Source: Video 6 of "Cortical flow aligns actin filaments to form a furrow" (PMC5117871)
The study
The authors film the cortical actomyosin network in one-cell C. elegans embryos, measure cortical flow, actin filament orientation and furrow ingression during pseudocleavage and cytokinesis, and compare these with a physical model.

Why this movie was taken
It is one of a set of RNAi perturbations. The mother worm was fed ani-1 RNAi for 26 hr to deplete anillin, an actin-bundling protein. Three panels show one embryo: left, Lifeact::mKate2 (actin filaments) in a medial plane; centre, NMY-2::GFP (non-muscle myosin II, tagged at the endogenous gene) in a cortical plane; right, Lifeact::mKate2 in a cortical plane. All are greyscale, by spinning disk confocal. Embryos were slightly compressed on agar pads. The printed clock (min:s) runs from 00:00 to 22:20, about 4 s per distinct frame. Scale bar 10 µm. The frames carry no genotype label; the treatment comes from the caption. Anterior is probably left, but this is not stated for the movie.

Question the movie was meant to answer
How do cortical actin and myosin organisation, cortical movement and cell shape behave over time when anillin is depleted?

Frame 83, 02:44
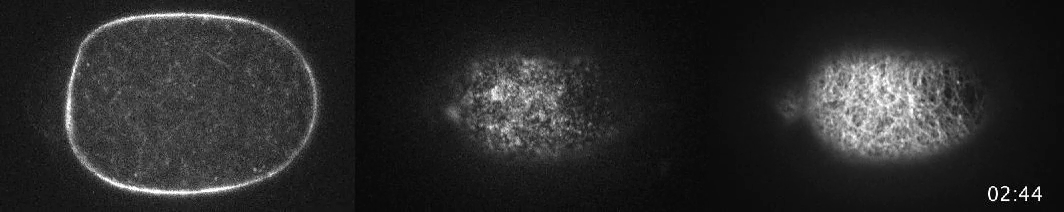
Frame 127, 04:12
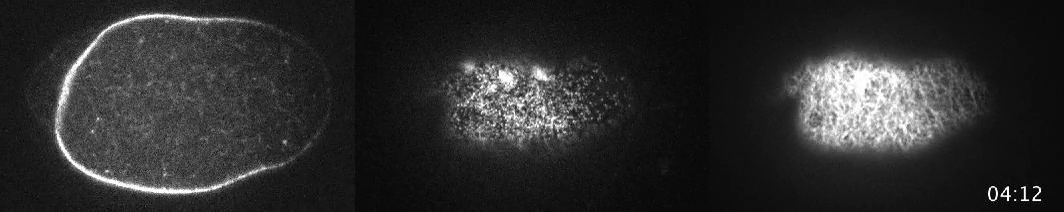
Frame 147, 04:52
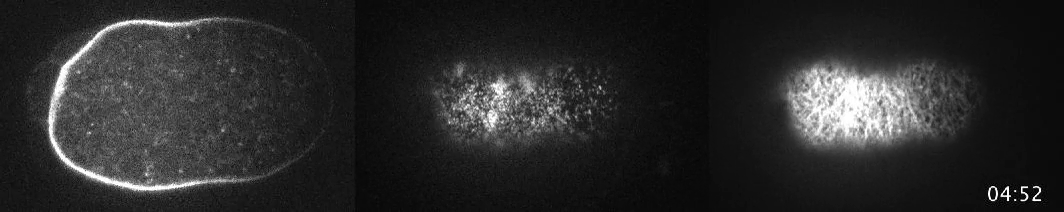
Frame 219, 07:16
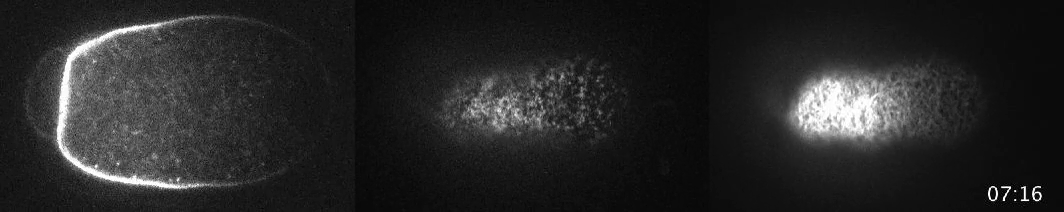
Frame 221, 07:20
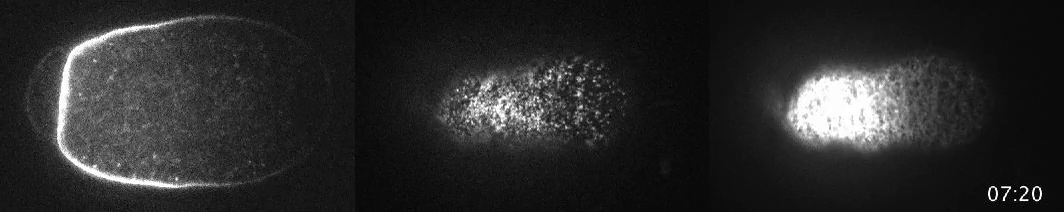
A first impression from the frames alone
The anterior cortex stands for about 8 min as a thick plate across the cell, with a cytoplasm-like dome beyond it, before the dome becomes the new pole. Seen: a dome with a faint Lifeact rim appears from about 02:00. The old cortex stays behind as a taut, thick plate. The dome narrows to a small hemisphere by 09:36, its rim brightens, the plate comes free on one side by about 10:55, hangs inward and shrinks away by about 14:24. Known: ordinary blebs regain a cortex within tens of seconds to a minute or two, so minutes with almost no rim actin is unusual. Inference: membrane detached from a highly tensed cortex and could not rebuild its own, perhaps because RhoA activity, actin nucleators or membrane linkers stayed with the plate. If so, this is a natural experiment in cortex assembly on bare membrane beside an intact old cortex.

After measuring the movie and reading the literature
Cell front detaches and regrows its skeleton late
In the one filmed worm embryo treated to lose anillin, the actin layer at the front end seems to have peeled off the cell surface and stood across the cell for about nine minutes before the bulged-out surface regained a dense layer of its own.

The observation holds in the only anillin-depleted embryo on film (1 of 1). The anterior actin layer retreats about 5 µm, and a faint line stays beyond it, enclosing a shallow dome. The line keeps its place while the old layer, now a bright plate, moves, so it is not glow. At mid-height its edge carries almost no Lifeact above the dome interior until frames 281-289, about 7.5 min. The plate opens at its lower end by frames 331-337. The flap then shortens inside the cell while the dome edge becomes the anterior pole. In the cortical plane the young dome already has a sparse mesh, so 'bare' is too strong.

The best reading is a very large bleb: cortex pulled off the plasma membrane. This is inferred mainly from the ending. No membrane marker or photobleaching exists here, and dome brightness cannot prove cytoplasm. An incomplete polar-body-like division is less likely, since no ring or neck was seen.

Why recovery is late is open. I first thought both actin-poor poles recovered together. A fairer test with equal thresholds went against that: the dome leads the posterior pole by about 1.5-2 min at 10-20 counts and about 3 min at 30 in the bands where both cross. A cell-wide clock may still permit recovery, and the untreated embryo's posterior pole is also low for minutes, but it is not shown. The first reader's idea, factors held on the plate, is untested too; the posterior pole shows that slow recovery can occur without a plate. Anterior myosin falls during recovery, with bleaching not excluded.

No comparable dome was seen in 0 of 3 movies with a medial view (untreated, nop-1, mlc-4; the nop-1 bump in a check is polar-body-sized). With one treated embryo, a link to anillin, or to compression, is untested.

The paper prints a frame with plate and dome (Figure 4—figure supplement 1c) without comment. Figure 4—figure supplement 2e shows the mean ani-1 ingression shifted anteriorly, described as 'a remaining initial anterior ingression'. Since shape was segmented on the medial image, contours in such embryos might follow the plate and not the membrane; this is inference and was not tested.

Bleb cortex usually reforms in 10-30 s (PMC4632591), and stable blebs with a degraded old cortex are known (PMC12699424). What remains new is the scale, the long delay and the long-standing old cortex, in one embryo: a new case of a known kind.

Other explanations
1. Incomplete extra division (polar-body-like lobe) with a double-membrane plate that later regresses. For: opens from one side. Against: no ring or narrowing neck at the start; plate continuous with the old cortex. About 8%.
2. Dome is perivitelline fluid or shell layer, and membrane follows the plate. For: dim interior, fixed edge. Against: mesh and a little myosin in the dome; edge becomes the cell boundary and leaves the shell. About 5%.
3. Glow, focus or display artefact. For: saturated plate adds glow to the interior. Against: sharp stationary line 30-40 px from a moving plate. Below 2%.
4. Recovery released at both poles by a cell-wide clock. For: both rims rise after a long low period, while anterior myosin falls; wild-type posterior rim is also low at 02:40-06:40 and recovers at about 8-10.7 min. Against: the dome leads by about 1.5-2 min at 10-20 counts and about 3 min at 30, and rises faster; bleaching confounds the myosin fall. About 30%.
5. Factors held on the plate (first reader). For: long low period beside an intact dense cortex. Against: the other actin-poor pole recovers even more slowly without any plate, so a plate is not needed for slow recovery. No direct test. Part of the 40% for local causes.
6. Pad compression and shell room, independent of anillin. Not excluded.

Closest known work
Nearest opened: PMC4632591 (passages read), the standard bleb cycle: expansion stops and a cortex reforms after about 10-30 s, retraction takes 1-2 min; it also models blebs started by cortex retraction. Same: membrane off old cortex, then new cortex. Left as new: about 7.5 min delay, the whole anterior cap of a zygote, and an old cortex standing for about 9 min (one embryo).
PMC12699424 (opened; only abstract-length text available): new cortex under the bleb, old cortex completely degraded, bleb becomes stable. Same end state; Dictyostelium, small cells.
PMC6226289 (passages read): ani-1 RNAi slows flow and lowers foci density; no detachment in passages returned.
PMC6679585 (passages read): membrane leaves the eggshell at the furrow; different.
PMC2323969 (passages read): actin depletion; nothing similar found.
Not opened, abstracts only: PMC4522647 (leader blebs under confinement), PMC2924899 (invaginations on a weakened zygote cortex), PMC5230765 (anillin links ring to membrane).

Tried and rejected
- Synchronous recovery at both poles: withdrawn. The first onsets (frames 295 and 287) used thresholds scaled to very different noise (about 19 against 5 counts). At equal thresholds the dome leads in every band and threshold that could be compared, by 22-108 frames (about 0.7-3.6 min). Hinge fits overlap but are unstable (dome 251-307, posterior 231-319), so they neither rescue nor refute a shared start.
- Myosin fall as trigger: correlation only; posterior signal in the same panel also declines.
- Dome brightness as evidence for cytoplasm: rejected.
- Automatic count of rows with a second outer line: rejected, fires on noise and polar bodies in controls; the control comparison is visual.
- Area bookkeeping: body loses 2,409 px by frame 97, automatic dome area is 4,986 px including corners; does not match, not used. Its chord column hit the scan limit.
- Recovery as a wave from dome margins: angular onsets irregular.
- First cortical montage was blank, replaced by a check.
- Small bright-rimmed bump on the nop-1 embryo: polar-body-sized, slides and leaves the plane; not counted as a repeat.

